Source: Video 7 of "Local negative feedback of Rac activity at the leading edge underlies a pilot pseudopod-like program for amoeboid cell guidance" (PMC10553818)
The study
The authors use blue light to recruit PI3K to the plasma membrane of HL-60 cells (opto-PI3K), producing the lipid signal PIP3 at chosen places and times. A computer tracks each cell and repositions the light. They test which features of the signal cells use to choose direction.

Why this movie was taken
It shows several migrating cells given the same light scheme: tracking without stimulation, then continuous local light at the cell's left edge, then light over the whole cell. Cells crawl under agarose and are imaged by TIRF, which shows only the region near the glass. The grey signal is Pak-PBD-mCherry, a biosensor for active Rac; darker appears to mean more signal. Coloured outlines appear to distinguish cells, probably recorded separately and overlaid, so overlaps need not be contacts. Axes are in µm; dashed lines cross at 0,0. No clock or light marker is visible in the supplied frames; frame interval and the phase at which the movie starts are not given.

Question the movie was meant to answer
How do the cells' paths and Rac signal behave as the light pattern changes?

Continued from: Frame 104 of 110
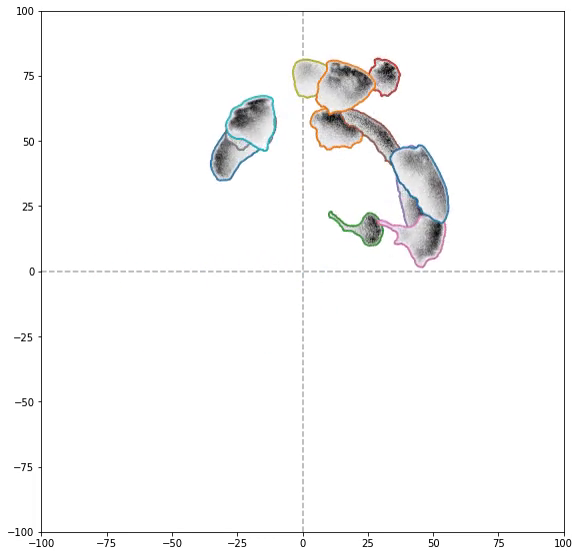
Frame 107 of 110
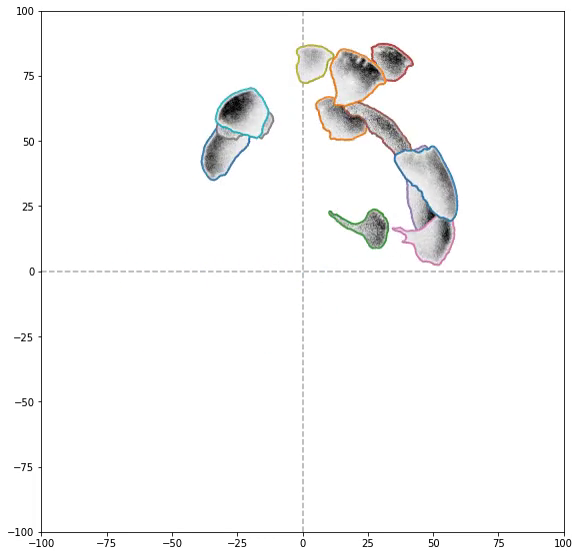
Most cells keep the headings they have taken, and several narrow their Rac signal onto the advancing side, so polarity stays stable under the presumed whole-cell light. The leading orange-outlined wedge turns further rightward: its left flank withdraws, its rear tapers, and Pak-PBD concentrates along the margin facing positive x and y. Pale notches persist there, so ruffling or patchy glass contact does not stop advance. In the blue-outlined crescent, diffuse Pak-PBD regathers at the positive-x margin. The pink-outlined cell advances the same way, and its strand finally shortens.

The red-outlined cell regrows a positive-x tip while moving toward positive y, so it keeps some rightward bias. The cyan-outlined cell is still the exception, its clumped Pak-PBD merging into a smooth cap as it moves toward positive y and negative x.

The green-outlined cell's lobe broadens and advances about 2 µm toward positive x while its tail tip returns to the same place after briefly dropping from the outline. This supports an anchored tether. Its Pak-PBD becomes slightly paler as the lobe spreads but stays densest on the positive-x side, so this is still a working front, not a failing one.

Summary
HL-60 cells crawl by keeping active Rac and actin growth at one side and contractility at the other. Light-recruited PI3K makes PIP3, which feeds this loop directly. Until frame 11, the cells moved on differing headings, consistent with unstimulated migration. Light spots appeared at frame 12 and followed each cell's left flank. Turning was delayed and uneven: some cells turned by frame 19, while the leading orange-outlined cell first pushed straight on, then swung over frames 31–40. By frame 54 fronts had rotated progressively leftward, with Pak-PBD moving around the margin and old rears retracting. The last spots were at frame 60, near the origin, probably when whole-cell light began. Cells kept their polarity and ran roughly straight, some broadening their fronts by frame 79. From about frame 70 to 85 a rightward drift grew in several cells, and Pak-PBD gathered on that side; by frame 107 the twelve tracked cells had fanned out, about nine on the positive-x side and three on the other. Frame interval is unknown, so these times are frame numbers only.

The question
Largely answered for paths and Rac. Local left-edge light is followed by gradual left turns, with Pak-PBD building on the lit flank and the front rotating (frames 19–54). After the spots vanish, cells retain polarity, run nearly straight, then mostly bend right with Pak-PBD on the formerly unlit side (frames 79–107), although the cyan-outlined cell, a neighbouring blue-outlined one and a mostly hidden grey-outlined one go left. Whole-cell light is unmarked here, but in the study's single-cell recording of the same scheme a whole-cell ring replaces the left spot near the origin and the cell then turns right. Simple loss of spatial bias predicts no shared right turn. Sensing the local rise in PIP3 would explain it, and a lingering Rac inhibitor on the lit flank is a way to do that rather than a rival: in the study's immobile latrunculin-treated cell, the prelit side responds less to later whole-cell light. In later modelling, a polarity circuit without inhibitor runs straight or stalls, and reversal needs both an inhibitor and slow PIP3 dynamics (PMC12874148). This movie shows neither PIP3 nor inhibitor, and has no control in which light simply stops.

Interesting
First, a minority turn left under presumed whole-cell light. Their left flank may have been less stimulated, or an existing Rac bias may have won. PIP3 responses to light vary strongly between these cells, and models with that variation also leave some cells unreversed (PMC12874148). The divergence is clear, its cause is not. Imaging a PIP3 sensor with Pak-PBD in each cell, and comparing with light-off controls, would separate these.

Second, the densest Pak-PBD can lie across the front and away from the spot (frame 54). Light may tilt a self-sustaining front instead of building one under the spot. I am moderately sure, since glass contact affects TIRF signal. A membrane marker for ratio imaging, and WAVE imaging or Arp2/3 inhibition, would test it.

Third, the green-outlined cell stretches between two Pak-PBD-containing lobes, then trails an apparent tether (frames 89–107). Its right edge advances steadily at about 0.7 µm per frame, roughly half the blue crescent's pace, and does not speed up when the left lobe leaves the outline. Competing fronts may share limited membrane or contractile resources, but this steady pace gives no sign that losing the left lobe freed the right one. This is one cell, and the left lobe's fate is unclear. Tension measurements, myosin inhibition or cutting the tether, with unmasked images, would test this.

